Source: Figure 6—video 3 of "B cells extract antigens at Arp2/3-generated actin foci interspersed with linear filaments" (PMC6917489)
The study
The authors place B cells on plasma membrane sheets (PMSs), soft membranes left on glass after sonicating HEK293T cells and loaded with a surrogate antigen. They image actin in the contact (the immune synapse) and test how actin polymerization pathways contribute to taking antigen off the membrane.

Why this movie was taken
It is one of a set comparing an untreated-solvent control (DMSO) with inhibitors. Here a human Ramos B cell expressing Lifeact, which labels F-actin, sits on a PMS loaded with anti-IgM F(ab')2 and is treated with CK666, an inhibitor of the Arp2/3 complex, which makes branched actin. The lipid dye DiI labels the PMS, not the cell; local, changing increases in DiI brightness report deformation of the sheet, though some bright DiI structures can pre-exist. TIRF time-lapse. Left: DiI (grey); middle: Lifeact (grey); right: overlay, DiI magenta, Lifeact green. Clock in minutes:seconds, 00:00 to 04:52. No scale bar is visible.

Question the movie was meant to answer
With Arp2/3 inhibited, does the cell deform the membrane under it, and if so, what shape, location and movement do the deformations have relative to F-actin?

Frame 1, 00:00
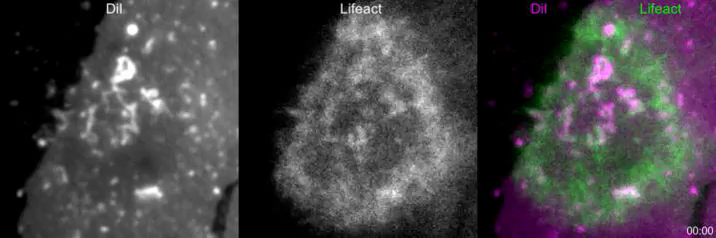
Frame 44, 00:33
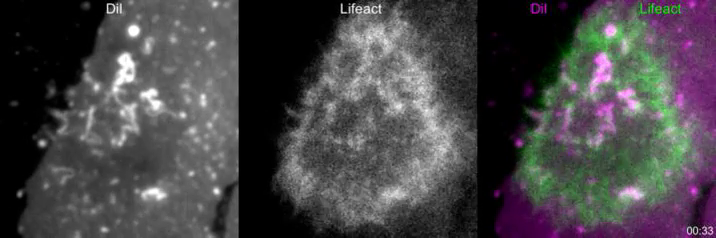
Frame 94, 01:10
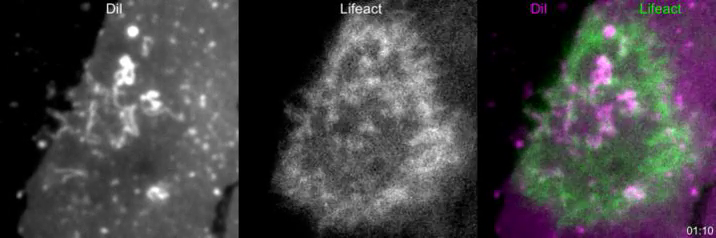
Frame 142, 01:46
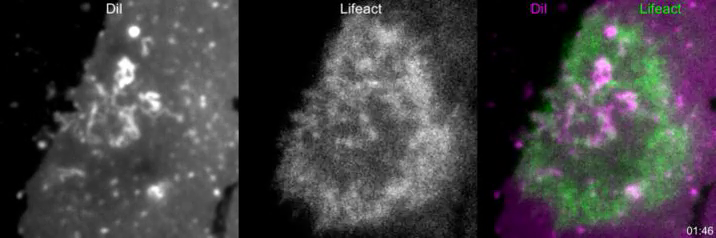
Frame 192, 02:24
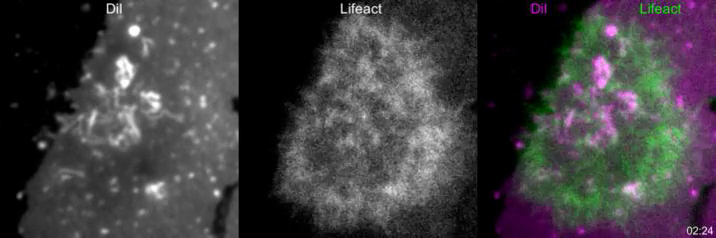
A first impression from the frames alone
The membrane ring seems compact when a discrete F-actin focus sits on it and open when the focus is weak or diffuse. Seen: at the start the ring is open and the actin over it is diffuse. From about frame 89 to 223 it is a compact or narrow double loop and a distinct Lifeact focus sits on it, with a bright segment at its base until the transverse arc breaks up. From about frame 300 the focus is broad and faint, and the ring reopens. Inference: a local actin structure may cinch an elastic fold that springs open when released. The notes describe the ring and the focus separately but not this inverse relation.

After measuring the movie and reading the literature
Membrane ring reopened as actin over it faded
In one immune cell given an actin-branching inhibitor, one looped membrane fold reopened within seconds of an actin patch over it fading, but its first closing happened without that patch, so what moves the ring is untested.

The claim cannot be settled from this movie. Acute actin removal and a second CK666 DiI movie are missing, and three tests went against it: the order at the first closure, repetition in 3 other movies, and the behaviour of the basal actin segment. What remains is one event in one ring of one cell.

The cell sits on a soft antigen-bearing sheet that has been drawn into curled folds. One fold forms a ring. It begins open (dip 0.45), becomes a partitioned double loop by about frame 30 (0.24), is nearly closed at frames 195-285 (0.05) and reopens near frame 292 (0.26). Correcting for fading and clipping keeps this sequence. A focus over the upper ring is weak until about frame 90, strong from about 110 to 280, and half lost at frame 294. After frame 190 the two run inversely (r = -0.93; -0.90 when the region follows the ring). An equal actin drop then occurred in 0.6% of 348 control patches.

The beginning does not fit. The large hole disappears while actin is flat or falling (r = +0.88 in frames 1-20), probably because a strand crosses the loop. The focus is then present for over a minute before full closure. Late in the movie the ring rounds further with no actin change. Thus 1 of 3 dip transitions is closely timed with actin.

The statistics are modest. Phase-randomised surrogates give p of 0.02 to 0.07 for a place chosen after the fact, and the relation is confined to the upper ring. Whole-ring actin is unremarkable and an unrelated bead patch also tracks ring area. DiI and Lifeact dim together at reopening, so a height change or membrane-following actin remains possible. Bleed-through is too small to be the main cause. Objects in the untreated, DMSO and SMIFH2 movies show no general inverse relation (medians -0.01 to 0.02).

The source paper marks this very ring as a tubule in Figure 6G, reports that deformation shape follows actin shape, and shows a loop remodelled by a fibre in Figure 6C. It says residual fibres under CK666 pull ridges by contraction and growth, and shows that foci are reduced but persist. It does not time ring closure against actin.

My judgement: this is an instance of the actin-linked membrane deformation already reported. The reopening coincidence is seen; its cause is untested. An elastic actin cinch is about 10% likely.

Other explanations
1. Coincidence of slow trends, about 35%. For: few independent swings, surrogate p 0.02-0.07, and an unrelated patch at the bright bead tracks ring area (detrended r -0.77). Against: joint steep change near frame 290, with an equal actin drop in 0.6% of patches. The circular-shift result (no shift as negative) is weak for the same reason.

2. Membrane first: compacted membrane gathers cortex, or a height change dims both channels, about 20% (inside the coupling share). For: DiI at the focus site fell with Lifeact (233 to 190 vs 140.7 to 111.7, frames 231-280 vs 310-345); DiI and Lifeact match pixelwise in every phase (r 0.56-0.79). Not excluded.

3. DiI bleed-through as main cause, 5-10%. Bead: dDiI 131, dLifeact 15; slope outside the cell 0.115. Focus: dDiI 80 to 121, dLifeact 17 to 45, so about 5 of 28 units are predicted. At frames 45-75 the site was DiI-bright (224, 46% saturated) without a focus. Saturation hides true DiI, so a share remains.

4. Saturation alone, under 10%: reopening survives clipping, but early dips are compressed.

5. A strand crossing the loop lowers the dip without constriction: likely for frames 1-30 (by eye).

6. Drift or focus, unlikely: tracking the ring does not remove the relation; static spots stay sharp. The bead moved about 4 px, measured in a truncated window; the ring centroid about 2 px in y and 3 px in x.

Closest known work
PMC6917489 (opened): nearest; same cell and ring, actin shaping and pulling DiI tubules, and a loop remodelled in Figure 6C. What is left as new: one timed coincidence of ring reopening with loss of an overlying actin patch.

PMC6599028 (passages opened): B cell actin patches correlate in space and time with bead movement in soft gels and are read as protrusions; no membrane rings.

PMC9142150 (passages opened): formin-made, myosin-contracted arcs, increased by CK-666; on coated glass, no presenting-membrane folds.

PMC12107191 (passages opened): antigen mobility and force; no ring result in the passages read.

PMC9576739 (not opened, abstract only): actin pushing at clathrin-lattice edges; Arp2/3-dependent, different structure.

Natkanski et al. 2013, cited by the source for actin accumulating on invaginations, did not appear in the searches and was not opened.

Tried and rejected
- Whole-ring actin: not unusual among 182 patches.
- Lag: detrended whole-ring curves change sign at long lags, showing slow shared trends; for the focus, the dip correlation is strongest at zero lag but broad. No usable order.
- Basal segment as clamp: inconsistent or opposite sign.
- Size-spread test on 28 to 48 objects per movie: no general effect; main matched median -0.08 vs mismatched -0.01.
- Hole test in 3 other movies: no effect. The second qualifying object in this movie reverses after frame 190.
- Saturation alone: rejected by clipping.
- Bleed-through alone: rejected by bead slope and frames 45-75.
- Drift as cause: rejected by the tracked region.

